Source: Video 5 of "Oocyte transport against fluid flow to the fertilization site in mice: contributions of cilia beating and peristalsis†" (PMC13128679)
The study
The author exposes the oviduct of anaesthetised, hormone-primed ICR female mice (10–11 h after hCG) in a chamber with circulating buffer at 37°C, and follows cumulus-oocyte complexes (COCs) inside it. The aim is to separate the roles of ciliary beating, muscular peristalsis and fluid flow.

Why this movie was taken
It is the cilia-inhibition experiment. One COC, fixed with glutaraldehyde and stained with haematoxylin so that it shows as a dark blue spot through the oviduct wall, was placed on the fimbria. When it had reached the upper ampulla, less than 0.1 µL of 100 mM sodium orthovanadate, used to inhibit ciliary beating, was injected into the oviduct lumen at the ampulla. In some experiments a little India ink was added to make the solution visible; whether that applies here is not stated. Single colour view; labels mark the COC, injection pipette, uterus and playback speed (1× at the start; it may change later). No scale or clock is given.

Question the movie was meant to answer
How do the COC and the oviduct wall behave during and after the injection, and does the COC's position along the oviduct change?

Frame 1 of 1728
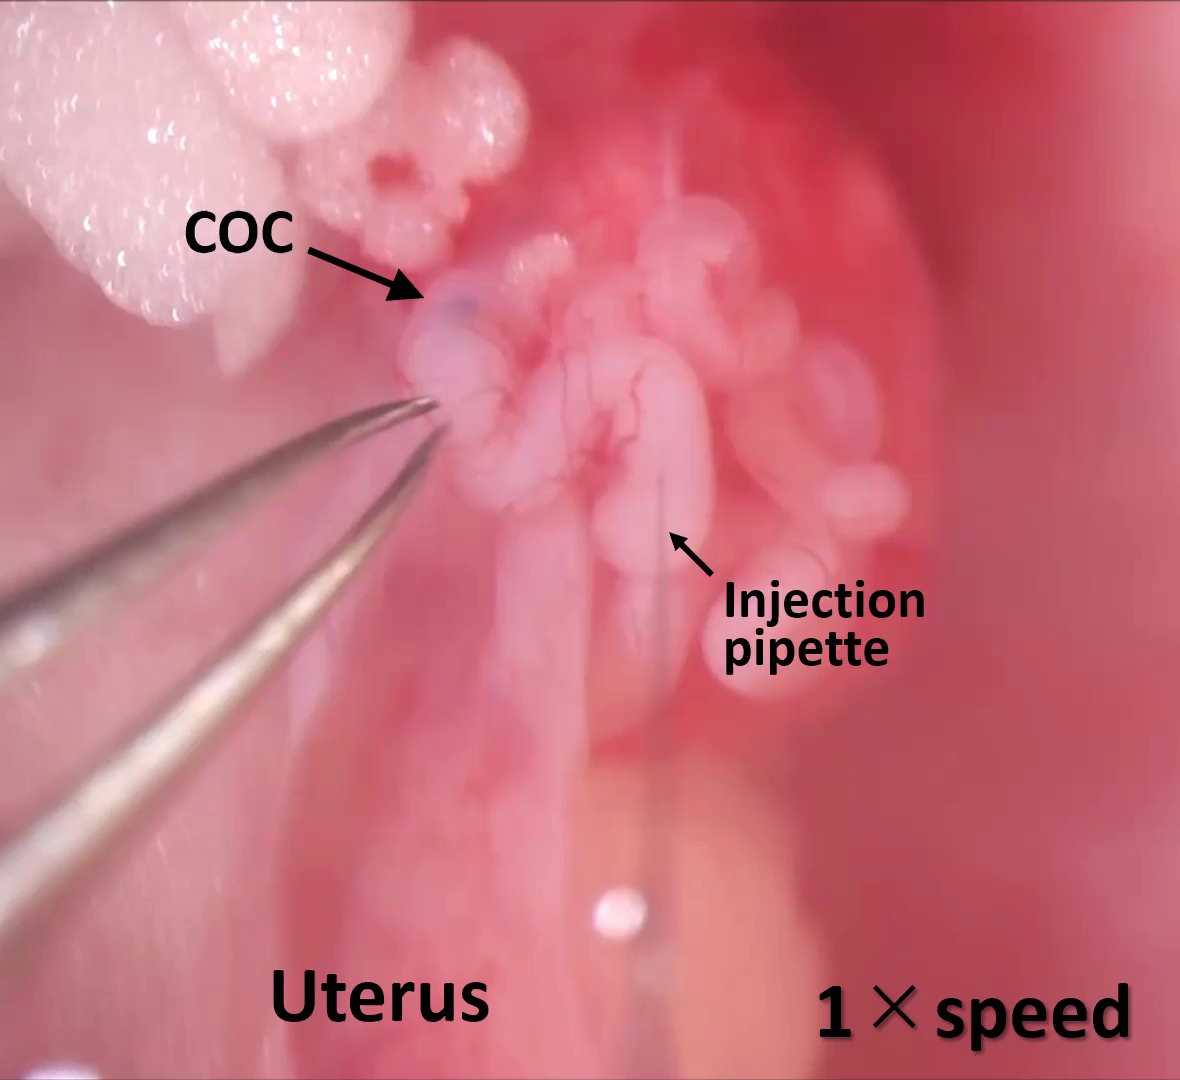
The mouse oviduct is a coiled tube that picks up ovulated COCs at the fimbria and carries them through the ampulla, where fertilisation occurs, toward the isthmus and uterus. From other work, the ampulla has a folded lining rich in multiciliated cells, whose dynein-driven cilia beat mainly toward the uterus. Around it lies a thin smooth-muscle coat that can squeeze or shuttle the contents, while secreted fluid adds a third possible force. This COC is fixed, so it is passive cargo: any movement must come from the oviduct or the injection.

Orthovanadate, a phosphate analogue, blocks the dynein ATPase and should stop the cilia. It is not specific, however: it also inhibits ion pumps and tyrosine phosphatases and can contract smooth muscle, so the wall's response matters as much as the COC's.

The COC now sits inside the upper ampulla, showing as a faint blue shadow through the thin wall, so the fimbria has already taken it in. Forceps hold the coil close by, and the pipette reaches a wide, pale loop some distance along the tube. No dark injectate or obvious local swelling is visible, so this is probably the pre-injection state. A single frame cannot show ciliary beating, which is unresolved here anyway, or peristalsis.

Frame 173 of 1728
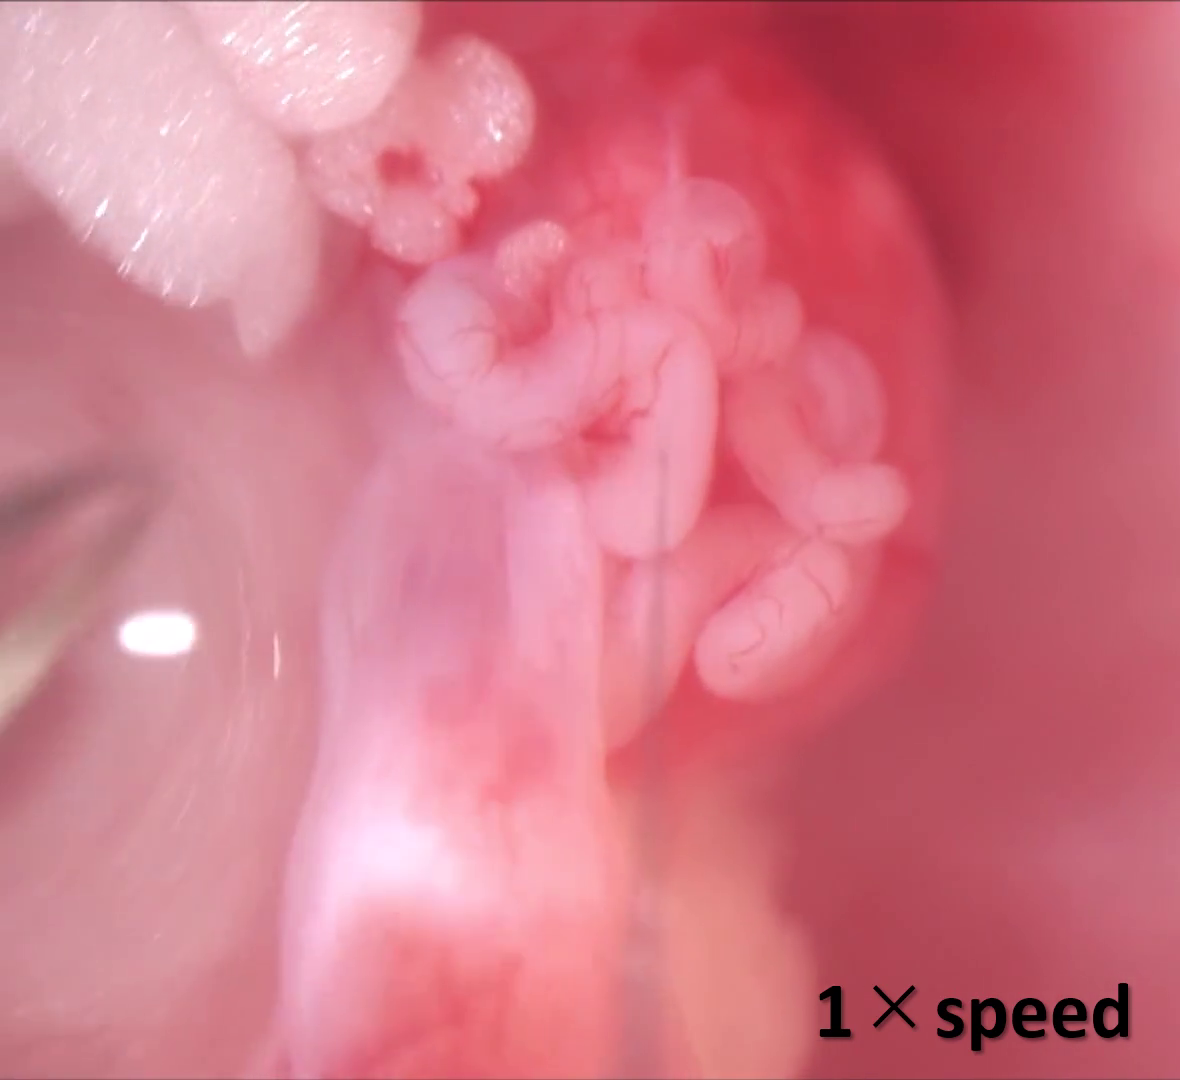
The COC is still lodged in the upper ampullary loop, and forceps, not the oviduct, cause the main movement here. The picture is a still for about the first 130 frames, so its lack of motion says nothing about muscle or cilia. Once the movie runs, the forceps move onto the loop holding the COC and press its wall at about frames 145–160. The stained COC then shows as a compact dark spot close to the wall, probably because the tube is flattened over it. When the forceps let go, the loop rounds up again within a few frames and the spot fades from view.

This places the COC in the end loop directly, and it makes its later disappearance a matter of depth or a covering fold, not transport toward the uterus. The neighbouring loops look fuller and smoother once the grip is off, which release and rotation can explain.

The pipette stays in place and no dark solution spreads along the lumen, so there is no sign of vanadate delivery yet. The bright patch on the uterine horn is probably surface glare, not a blanching contraction. No peristaltic constriction is visible.

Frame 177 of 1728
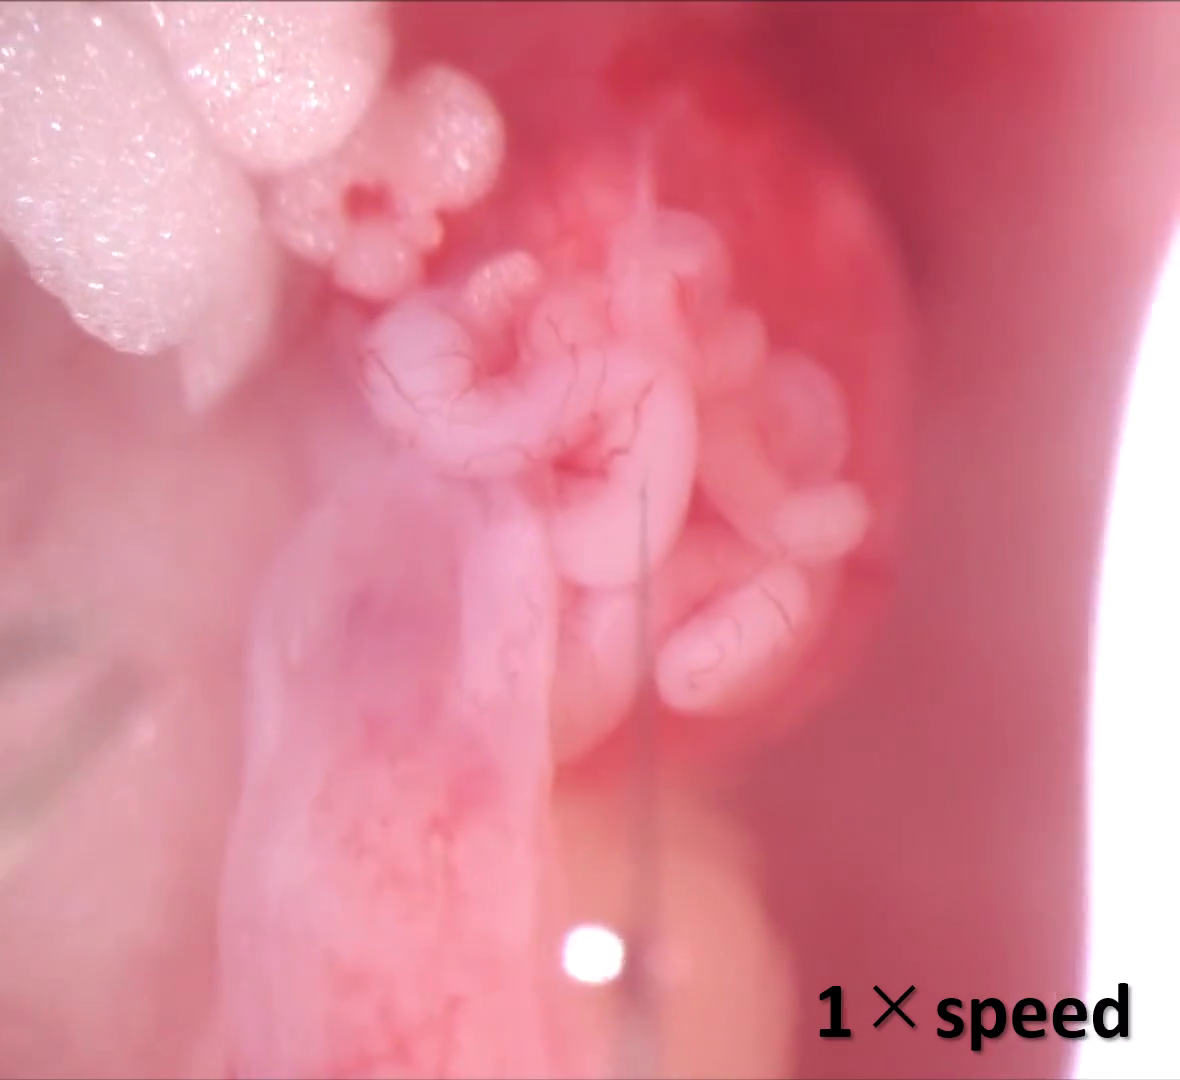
The oviduct shows no contraction or transport of its own in these few frames. The coil, uterine horn and neighbouring tissue shift together, while the loops keep their calibre and the surface vessels keep their branching pattern. A peristaltic contraction would narrow one segment and pass along the tube, so this shared displacement fits movement of the preparation or the view much better. The small differences in shift between the horn and coil probably reflect tilt or passive give in the flexible tissue.

The bright patch on the uterine horn has vanished at once, leaving evenly pink, vascular tissue, which strengthens the earlier reading of glare rather than blanching.

The pipette tip still overlies the ampullary loop, slightly nearer its edge, but whether it has entered the lumen cannot be judged. The loop has not swollen further and no dark fluid spreads along it, so vanadate delivery remains unconfirmed. The COC is still not distinguishable, leaving its position unknown.

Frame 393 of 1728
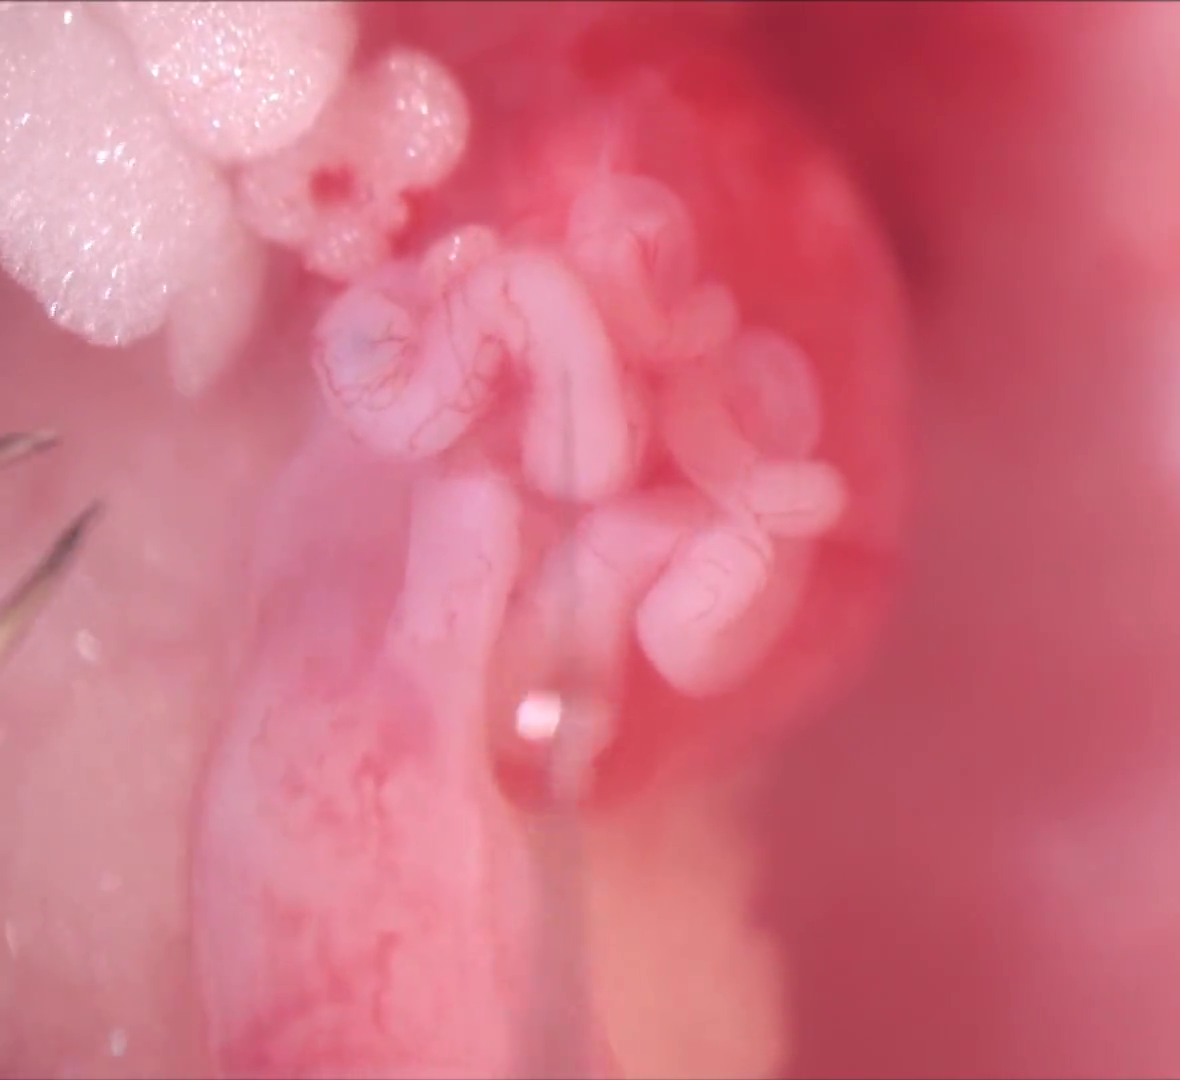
The uterine horn makes a large, smooth swing and carries the oviduct with it, while the COC stays in the upper ampullary loop. From about frame 187 the horn leans into an oblique, broad posture, the ovary and coils roll with it, and from about 286 they ease back. No forceps are in view during the swing, although the pipette remains in the ampulla. A myometrial contraction, a movement of the animal or an unseen pull could each do this. It is not a travelling wave in the oviduct itself.

The neighbouring ampullary loop turns early from a sagging curve to an upright arch and then keeps its shape and calibre, which fits being carried passively and propped by the pipette.

As the tissue returns, a faint bluish shadow comes back through the wall of the rounded loop nearest the ovary. It lies in the loop that held the COC before, so the complex was hidden rather than moved. The pipette now lies along the arch's far limb, perhaps within the lumen. Neither swelling nor dark fluid appears, so nothing yet shows that vanadate has been delivered, and the COC's stillness cannot be attributed to stopped cilia.

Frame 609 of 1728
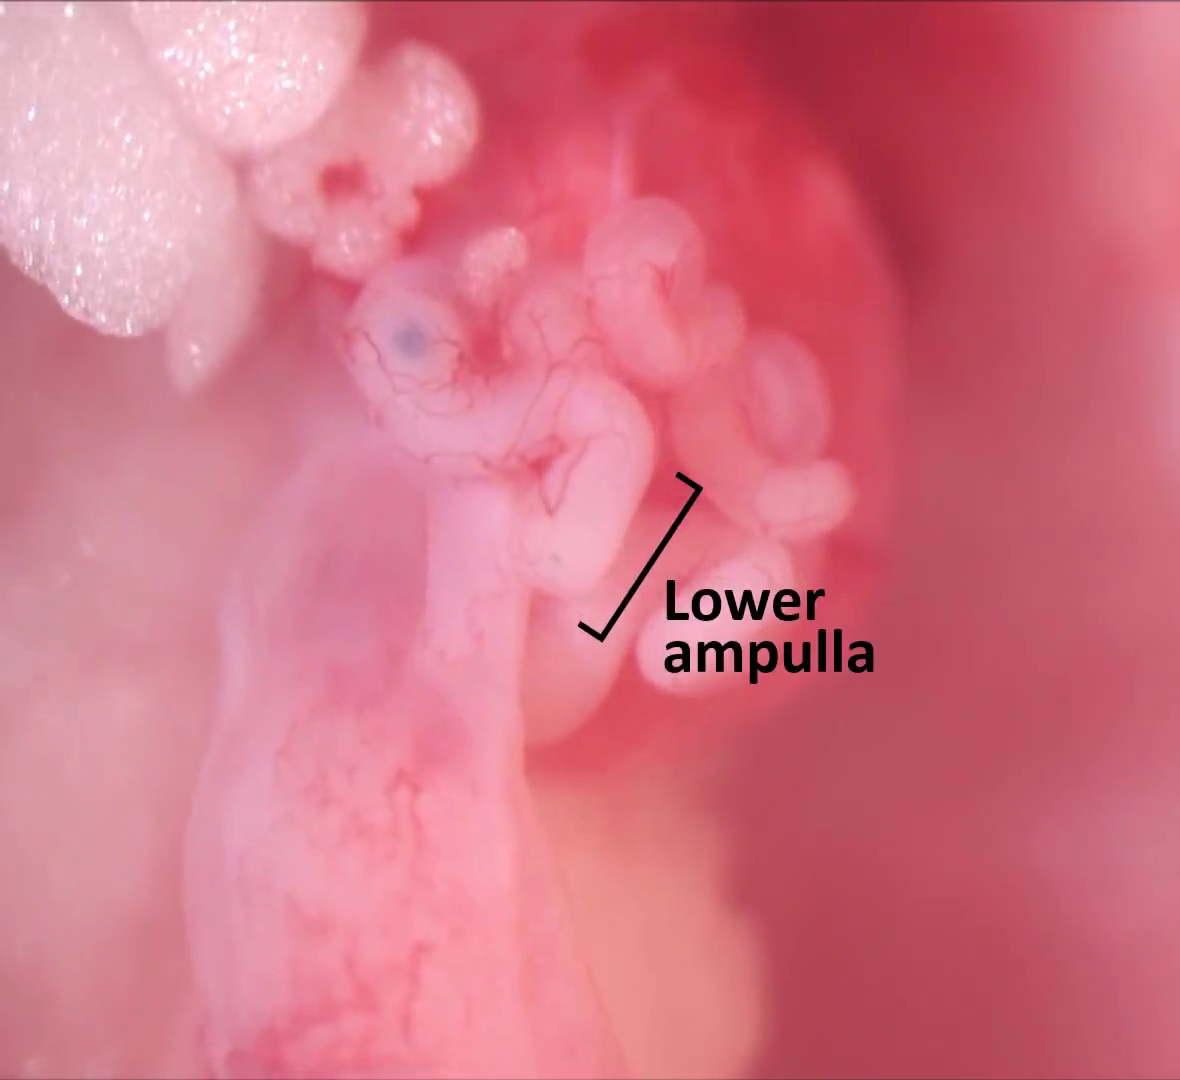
The ampulla receives the vanadate, and the injected fluid runs upstream toward the COC, which does not move. A faint grey tint, probably ink, appears at the crest of the arch beside the pipette tip by about frame 433, as the movie marks the injection. By about 445 it has crossed into the limb between the arch and the COC's loop, with the pipette still in the lumen. Injection pressure would drive this spread against the normal direction of transport. The pipette leaves at about 460–470. The tint stays in that limb until about 550, then clears within some 15 frames as the lower bend opens; the last of it lies just below the COC's loop. Bulk flow fits so quick a loss better than slow dilution. A few specks remain farther down, in the lower ampulla.

Freed of the pipette, the arch sags. Its hanging limb then shortens and rounds at about 510–530 and opens again by about 560–580, while nearby isthmic coils barely change, which fits smooth-muscle contraction, spontaneous or vanadate-induced.

The COC sharpens, probably nearer the wall or better in focus, but does not advance. That is consistent with lost ciliary drive, though the cilia themselves are not resolved.

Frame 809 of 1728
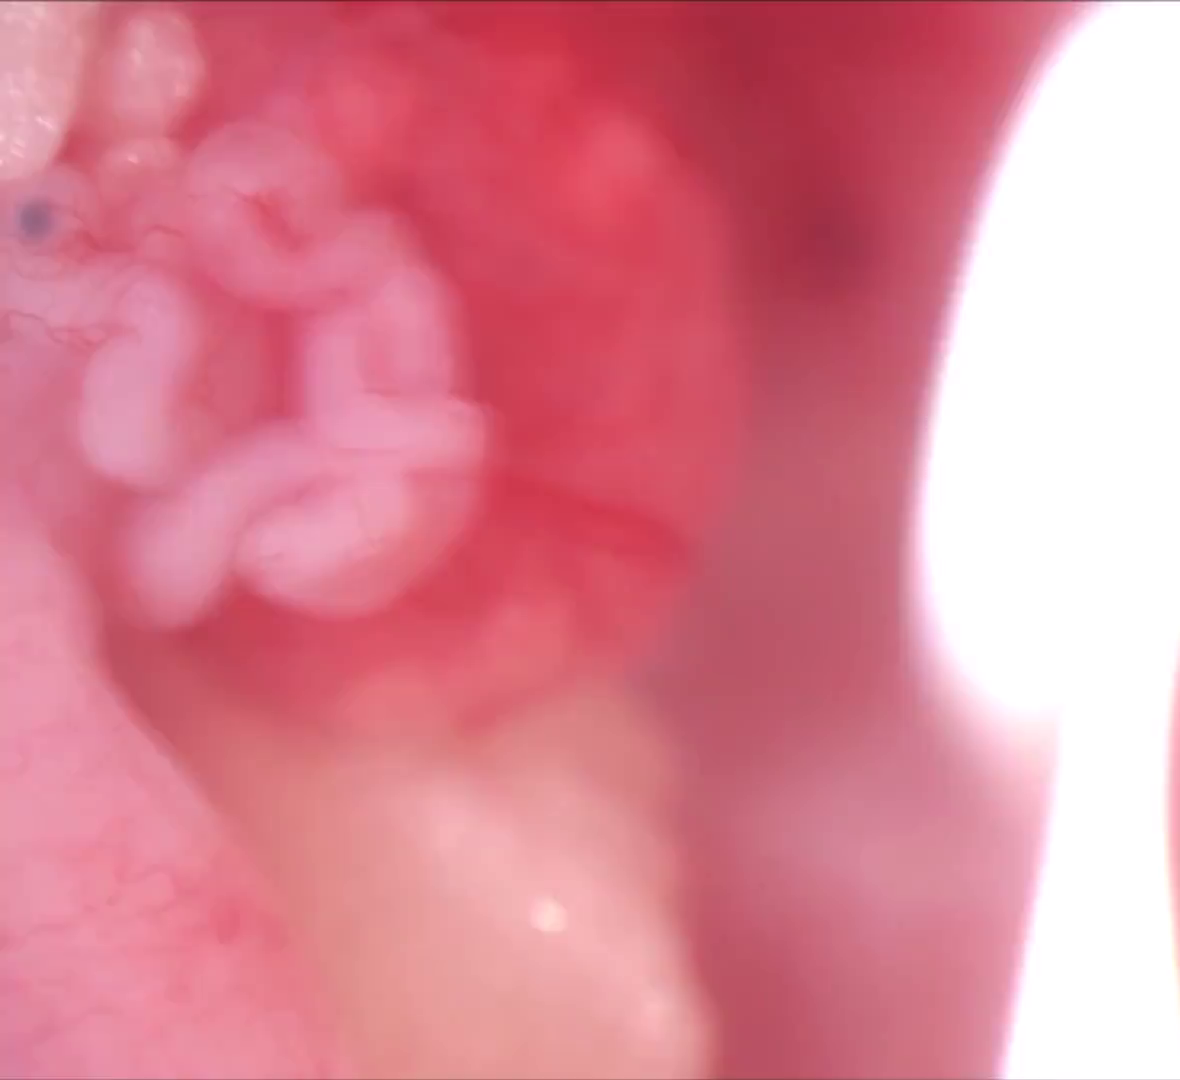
The lower ampulla bends and relaxes rhythmically while the COC stays in the upper ampullary loop, so muscle activity is not producing net transport over this interval. The inner angle of the bend opens as the hanging limb is drawn up, closes as it drops back, and opens again, peaking near frames 638 and 725, or once in about 88 frames at real speed. The fat and ovary bob about every 18 frames, in keeping with the animal's breathing, so the slower cycle belongs to the oviduct or its mesosalpinx. The isthmic coils barely change shape and no constriction travels along them. Whether the rhythm is spontaneous or driven by vanadate cannot be told.

The COC darkens and sharpens without leaving its loop, so it probably lies closer to the wall or in better focus. Loss of ciliary drive after vanadate would explain why the cargo stays put as the wall moves. Adhesion to the mucosal folds or weak fluid flow could do the same.

From about frame 736 the uterine horn swings smoothly into the same oblique posture seen before the injection, spreading the downstream coils into view. No instrument is visible, so uterine contraction or body movement is at least as likely as handling. The COC keeps its place in the tube throughout.

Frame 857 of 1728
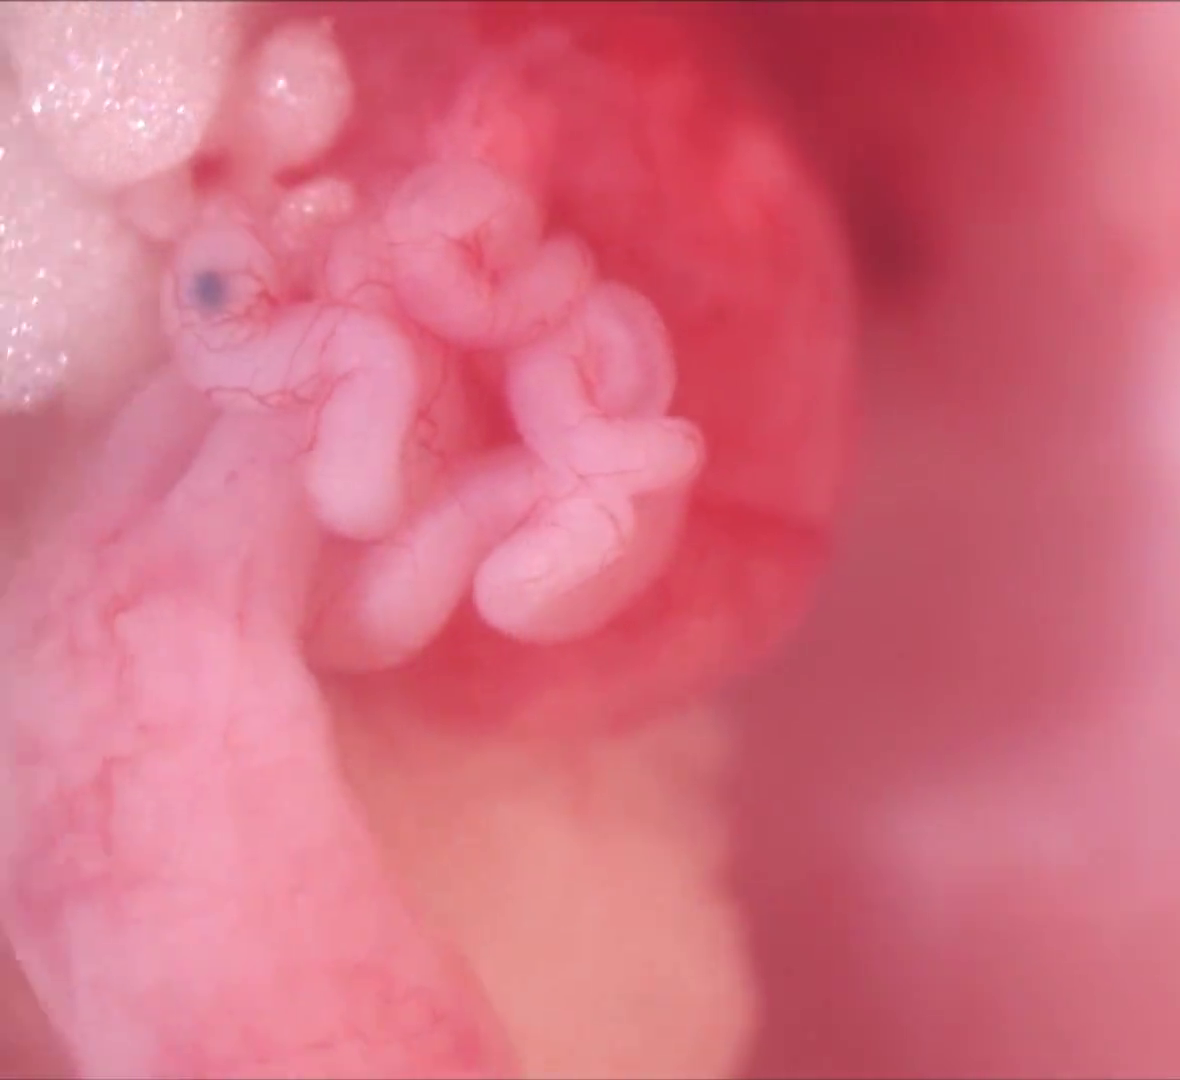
The uterine horn is now held in its oblique posture and begins to ease back, with no clear transport in the oviduct. The COC stays in the same rounded loop of the upper ampulla, beside the same surface vessels. For roughly the first half of the interval the tissue barely moves; then ovary, coils and horn drift back together. This retraces the earlier outward swing, so it reads as relaxation after it, whether the force came from myometrium, the animal's body or an unseen pull.

The lower ampullary limb keeps its hanging shape and calibre, and no constriction travels along it or the isthmic coils. The stretch is shorter than one of the bending cycles seen earlier, and the coil is viewed from another side, so a real pause in the muscle cannot be inferred.

The COC's fixed place is expected if vanadate has stalled the ciliary dynein. The interval is weak evidence, however: adhesion to the mucosal folds would look the same, and ciliary beating is still not resolved. No ink is visible in the lumen to show where the inhibitor has reached.

